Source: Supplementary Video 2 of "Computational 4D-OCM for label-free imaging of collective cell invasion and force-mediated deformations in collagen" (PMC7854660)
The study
The authors embed multicellular spheroids in dense collagen (6 mg/mL) and image them with near-infrared OCM, without labels or marker beads, to follow the cells and the surrounding matrix in 3D.

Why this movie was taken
It shows one co-culture spheroid, made from a 1:1 mix of MCF10AT1 cells (premalignant human breast epithelial line) and adipose stromal cells from lean wild-type mice. Imaging began right after embedding, every 40 min for 48 h; clock in HH:MM; scale bars 200 µm. Top left: scattering image (cells and collagen) in a plane through the spheroid's centre at the start. Top middle: same plane, with green marking signal that fluctuates between rapid repeat scans (mainly live cells; fine static structures may be missed). Top right: top-down projection of this 'cell' signal, coloured by depth from that plane (blue −100 to red +100 µm). Bottom left: 3D rendering of the 'cell' signal, seen obliquely. Bottom middle: cutaway of that rendering. The two cell types are not distinguished.

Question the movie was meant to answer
How do the spheroid's outer shape, its interior and the surrounding collagen look over two days?

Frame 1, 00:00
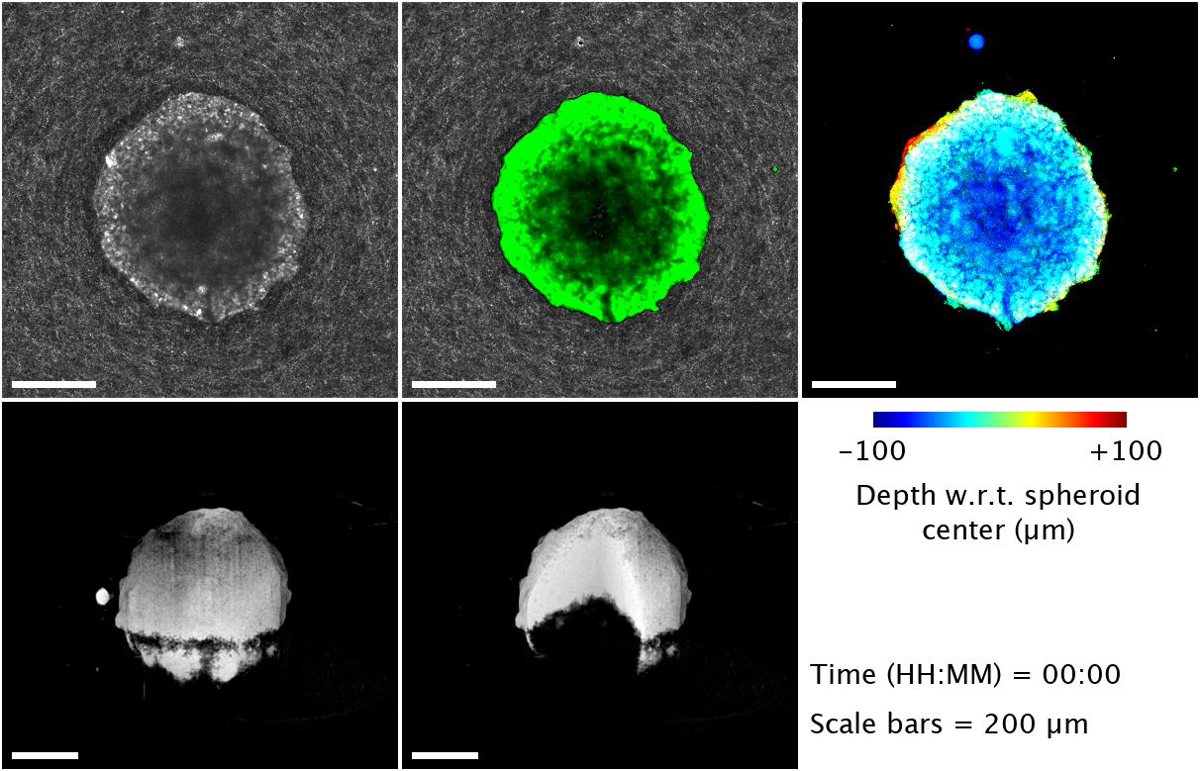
This spheroid is a ball of two cell types. MCF10AT1 epithelial cells normally hold together through cadherin junctions, while adipose stromal cells are mesenchymal, able to grip collagen through integrins, pull on it with actomyosin and cut it with proteases. In other tumour-stroma co-cultures, stromal cells often open tracks that epithelial cells follow. Collagen at 6 mg/mL has small pores, so cells leaving the ball must squeeze, deform or degrade the fibres. The experiment asks whether the cells stay cohesive or invade, and how the interior and matrix change as they do.

Just after embedding, the cells form one compact, roughly 500 µm aggregate with a nearly smooth border, a few low bumps and a small cleft, and no protrusions reach into the gel. Small isolated spots nearby are probably stray cells or debris, not invaders. The collagen is a fine mesh with no radial fibre bundles, so there is no sign yet of traction; its faint circumferential texture probably dates from embedding.

Live-cell fluctuation is strong in the rim and weak in the core. Oxygen-starved, less active cells could explain this in a ball this large, but light lost passing through overlying cells would look the same, and the missing far side in the renderings favours a substantial optical contribution.

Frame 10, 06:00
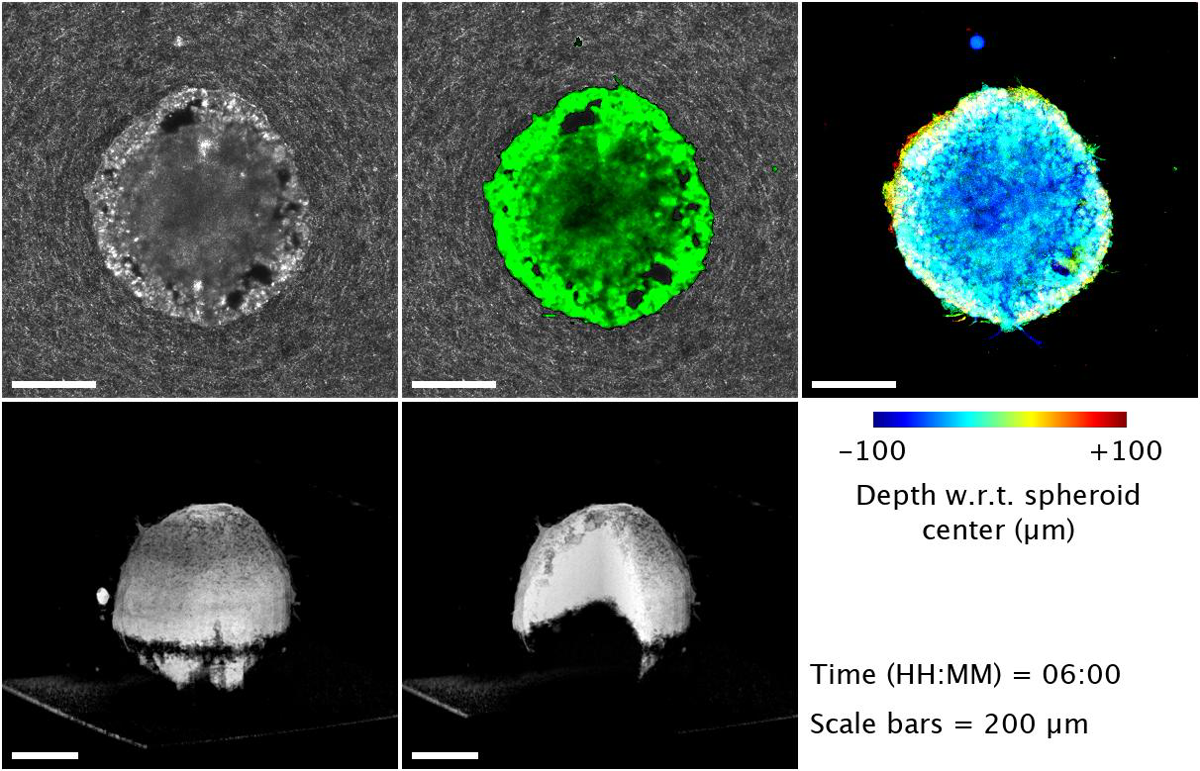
The spheroid is loosening from within while its surface cells begin to probe and pull on the gel. From about 02:00, small gaps open in the cell-rich rim. They multiply and enlarge, the biggest reaching roughly 80 µm. They lack both scattering and live-cell fluctuation, so they are probably fluid-filled spaces rather than packed dead cells. Their place in the rim argues against collapse of an oxygen-starved core. Cells may be pulling apart as they rearrange or haul on the collagen; epithelial fluid secretion is another possibility, and local cell loss is not excluded. The ball widens by about 5% and the small cleft largely closes.

By 05:20 to 06:00, thin spikes extend from the margin, including a strand tens of micrometres long at the shallow edge of the depth range. These are probably stromal cell protrusions gripping fibres, though the cell type is unmarked. The collagen forms no radial bundles, yet its fibres shift toward the spheroid by about half a micrometre near the margin, fading to nothing beyond 150 µm. That pattern fits weak traction by the surface cells. Because the gel is not pushed outward as the margin advances some 12 µm, swelling cavities alone do not explain the widening; cells are probably spreading into the gel.

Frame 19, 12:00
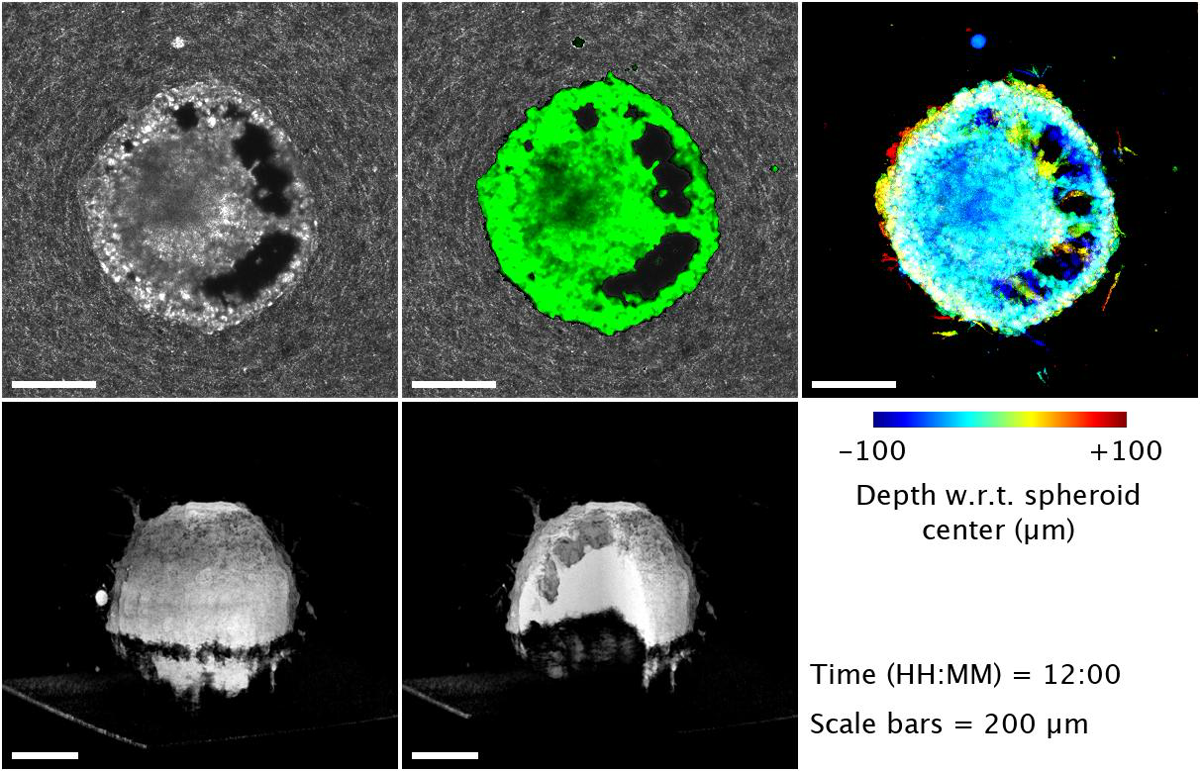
The spheroid is partly splitting into shell and core, while single cells start to escape. On one flank the small cavities enlarge and fuse between about 08:00 and 10:40 into two crescents, each roughly 250 µm long by 12:00. A living rim remains outside them, and cell bridges still span the spaces. Weakening cell-cell adhesion plus outward pull by the rim could drive this, though fluid secretion remains possible. Simple inflation fits less well, because a separate cavity elsewhere in the rim shrinks and cells re-partition the end of one crescent after 10:40. The margin also advances another 13 µm or so while the gel beyond it stays nearly still, its fibres moving inward by only 0.1-0.2 µm. A ball inflated by its cavities should push the gel outward, so the rim cells are probably growing or crawling into the gel.

Live-cell signal strengthens in the core beside the cavities, and scattering rises there too. Fluid gaps may pass more light, supporting the optical explanation, but cell movement could contribute.

Spindle-shaped cells now lie in the gel, apparently detached and up to several tens of micrometres out, many oblique or tangential. They are probably stromal cells. The collagen shows no radial alignment.

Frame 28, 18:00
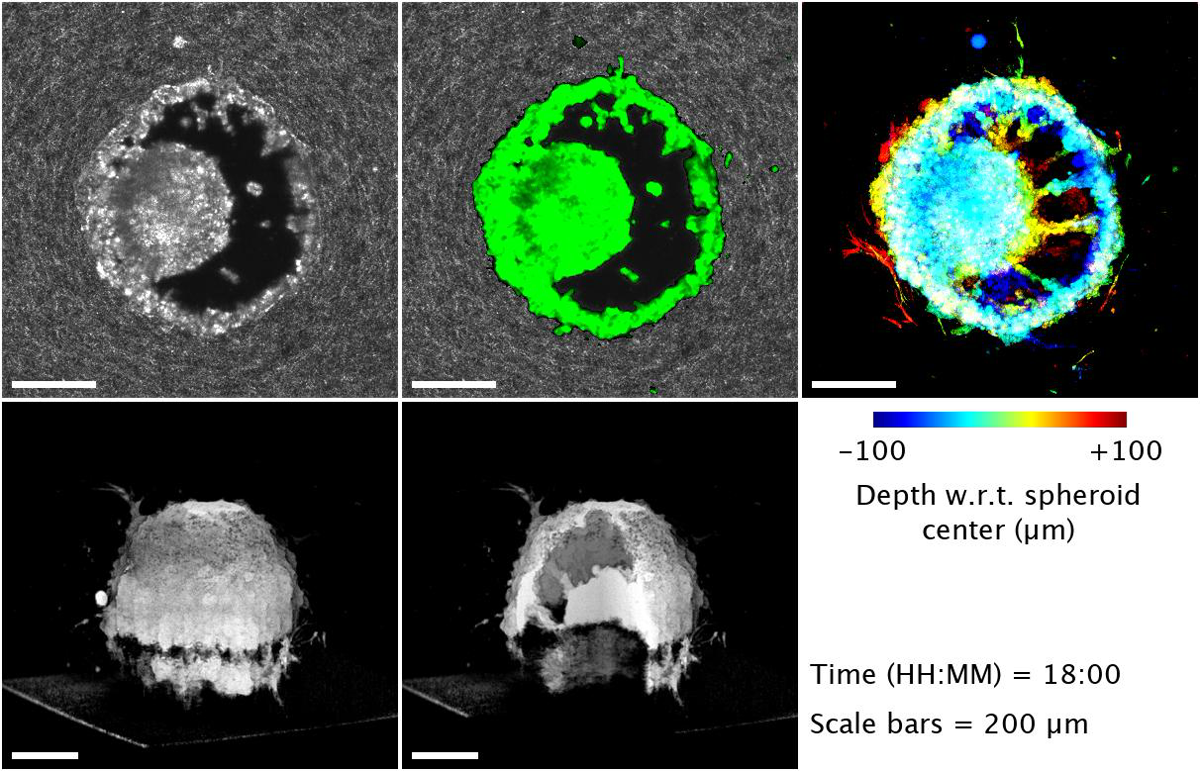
The spheroid has separated into a compact cell ball and a collagen-anchored shell, still joined on one flank. The crescents widen, and the bridge between them retracts at the central plane between 14:40 and 16:00, leaving one cavity up to about 150 µm wide. The outer width grows only about 4%, so the cavity enlarges mostly because the core withdraws. Its ragged face becomes smooth and convex, as expected if cadherin adhesion and actomyosin tension round it up while the shell grips the gel. Fluid must fill the space, but pressure alone would not readily round the core. Sorting of the two cell types is possible but untestable here.

Radial cell strands still cross the cavity off-plane, probably under tension; the "islands" within it are likely strands cut in cross-section.

Live-cell signal evens out across much of the core, which argues against a dead centre, though clearer optical paths may contribute.

Invasion advances locally: a branched cluster extends about 100 µm near the deep edge of the depth range, and another strand lengthens. The collagen still forms no radial bundles, but its fibres creep toward the spheroid by about 0.6 µm near the margin and half that far away. This is consistent with the shell pulling on the gel rather than being pressed against it.

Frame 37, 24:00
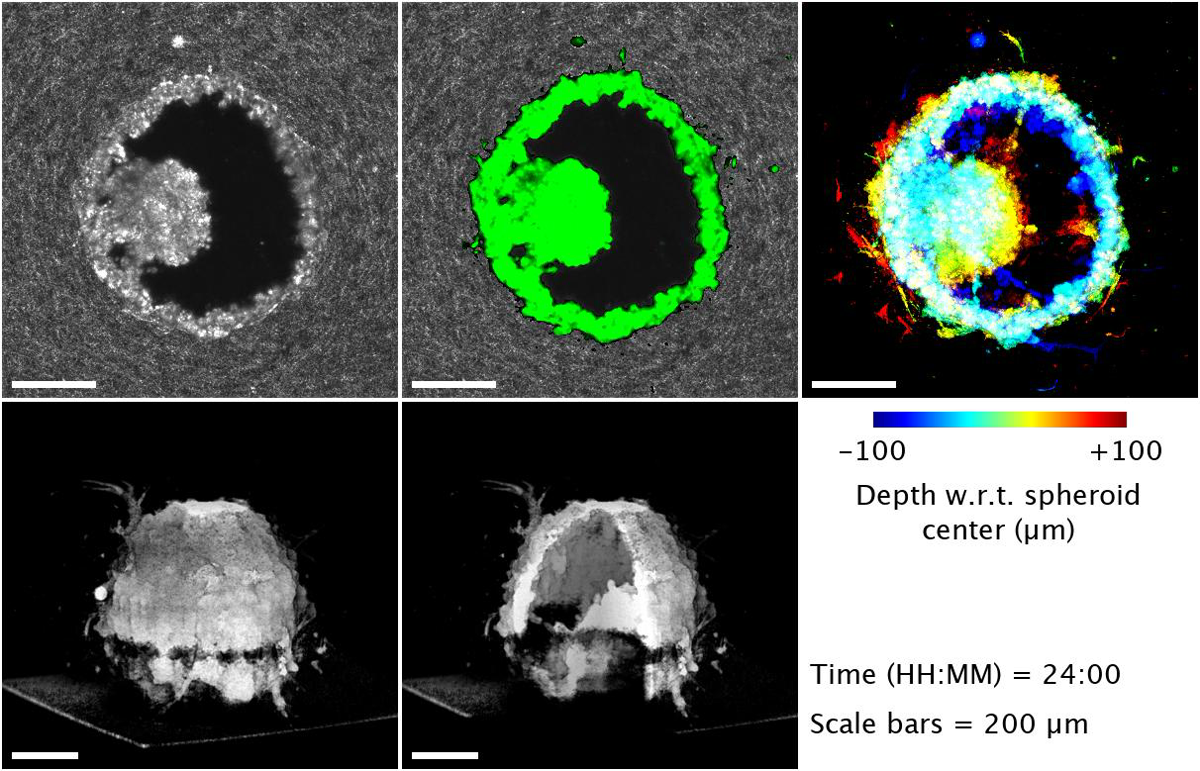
The core is losing its tethers to the shell. The radial strands thin out from about 20:00, and most have gone by 24:00, leaving only short remnants on the shell. The "islands" vanish with them, supporting the reading that they were strands in cross-section. A thin thread still joins core and shell from about 22:00 to 22:40, then parts. The core face withdraws gradually by about 50 µm, widening the cavity to roughly 200 µm, while the outer width grows only about 3%. Probably the core's cohesion and contractility overcame the strands' adhesions. The core's upper surface also starts to lie at greater depth, so this narrowing is part compaction and part displacement. New gaps undercut the flank still holding the core. Its live-cell signal is now nearly uniform, so contraction by extensive death looks unlikely, although some cell loss cannot be excluded.

Outside, the branched cluster breaks up into separate spindle cells, and a strand on another side pinches off from the margin at about 20:40. A strand extends from yet another side at a shallower depth. This is mainly single-cell, mesenchymal-style escape, probably stromal. The collagen forms no radial bundles, while its fibres move toward the spheroid by another 0.7 µm near the margin, less farther out, as continuing weak traction would produce.

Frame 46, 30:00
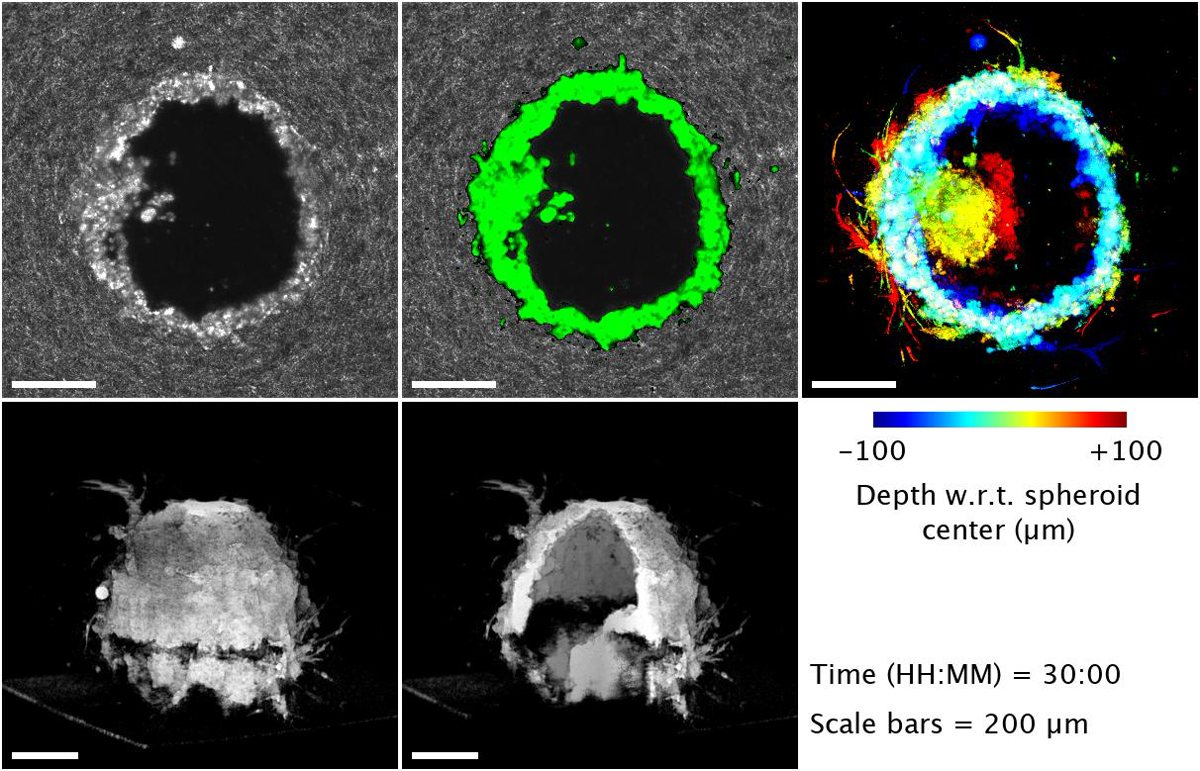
The core is withdrawing from the central plane toward the deeper flank, where it is still attached. Its cross-section shrinks slowly at first, then quickly after about 28:00, leaving a thickened flank and a few live-signal "islands" by 30:00, probably remaining bumps, strands or shed cells. Meanwhile the depth projection still shows a compact ball roughly 200 µm wide, now at positive depths. More live signal fills the lower cutaway, partly perhaps because the cleared cavity shades it less.

With its tethers gone, the core is probably drawn by its remaining adhesions on that flank. Settling cannot be assumed: which way gravity points relative to depth is not given, and the same group's earlier microscope imaged samples from below (PMC6411852), where deeper would mean upward.

The shell widens by only about 2%, suggesting matrix anchorage holds it open without the core. More elongated cells, probably stromal, extend into the gel, especially on the deeper flank beside the core. The collagen still lacks radial bundles. It creeps inward by about 1 µm at every distance, so overall gel shrinkage could now contribute besides traction. Bright streaks strengthen in the gel near spindle cells on the flank opposite the core; these may be gathered fibres or cell processes too static to register as live.

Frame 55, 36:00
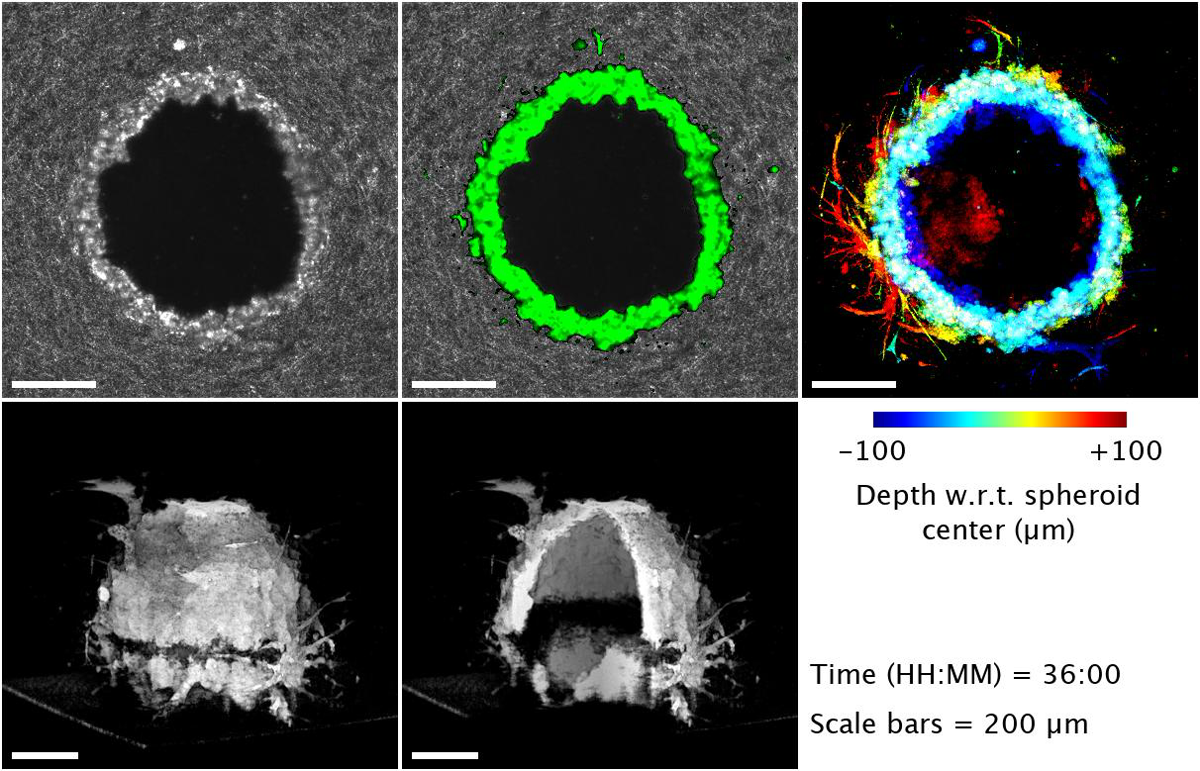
The core loses its last support at the central plane and recedes deeper, leaving the shell hollow there. Its upper surface passes from roughly +30-50 µm to near +100 µm, mostly by 33:20, as the thick flank thins to a rim and the shelf joining it to the shell in the cutaway disappears. A small bump left on the wall is gone from this plane by 36:00. The core's signal then fades in the depth projection as its surface nears the limit of that range. The cutaway still shows a large live mass below, so wholesale death is unlikely. That mass sinks at its upper face and shifts some tens of micrometres toward the deeper flank, while its lower edge hardly moves. Thus the core may be flattening or flowing onto that wall, not simply travelling as a rigid ball, though the lower edge may only mark the imaging limit. At most 15-20 µm per hour, the pace suits cells crawling or pulling through adhesions.

The shell widens by only about 1%, strengthening the case for matrix anchorage.

On the deeper flank, spindle cells and branching strands grow denser, reaching about 130 µm into the gel. They are probably stromal and may help pull the core, though this is untested. The collagen still shows no radial bundles at the central plane, and again creeps inward by just under 1 µm; the strands lie deeper.

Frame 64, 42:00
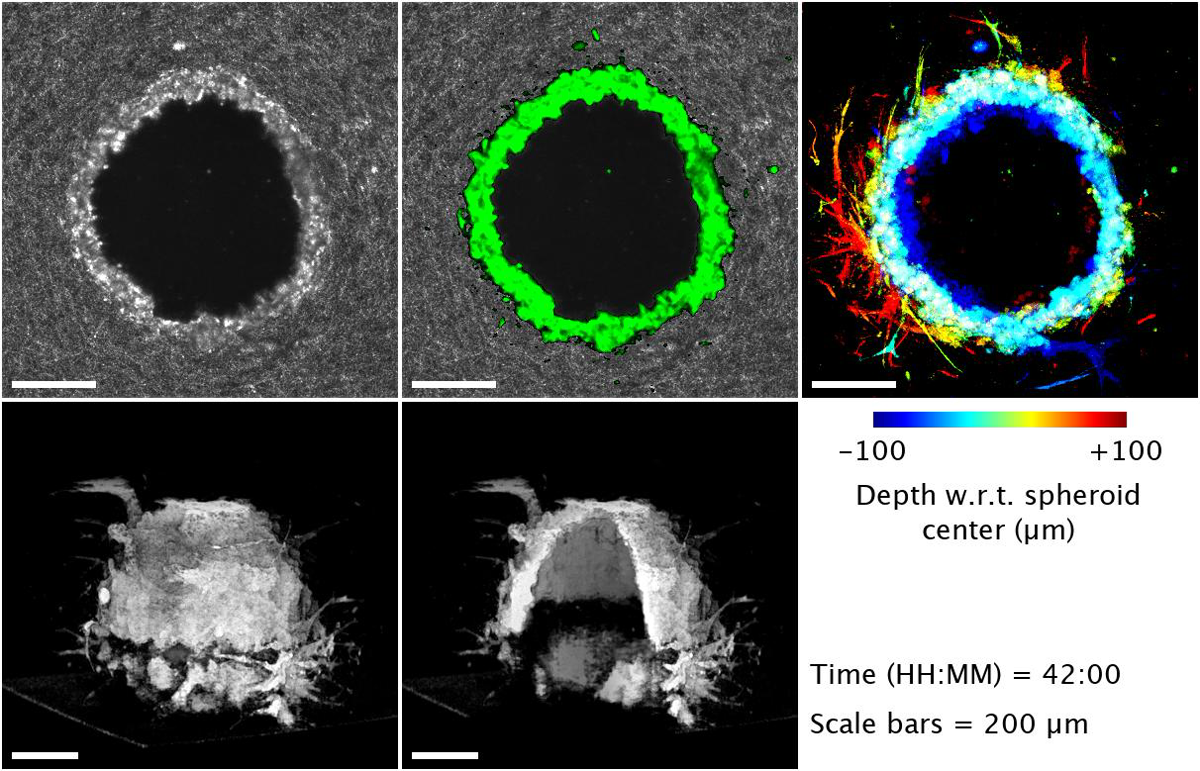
The core dwindles out of view, and the spheroid's central region is now a living, hollow shell. In the depth projection, the core's signal near +100 µm shrinks to scattered patches and is almost gone by about 41:20. In the cutaway the mass below also shrinks: its visible cut face falls to roughly half while the remainder retreats some 70 µm toward the deeper, more invaded flank. What remains stays about as bright, so uniform dimming with depth fits poorly. Core cells may be joining the wall or leaving through that flank, or the core may be passing beyond reach of the light; cell loss is also possible.

The shell's outer width hardly changes, while its inner face loses its last shoulder and becomes rounder. Probably the wall cells rearrange and contract around the cavity, still anchored to the collagen. Lower down, the wall looks more broken, perhaps thinned as cells leave, though shadowing could exaggerate the gaps.

Invasion continues on the deeper flank, where strands are increasingly accompanied by separate spindle cells, some running tangentially. A branched strand at negative depth also thickens. The central-plane collagen still shows no radial bundles and creeps inward by about half a micrometre; scattered bright patches near escaped cells suggest local fibre gathering or static cell processes.

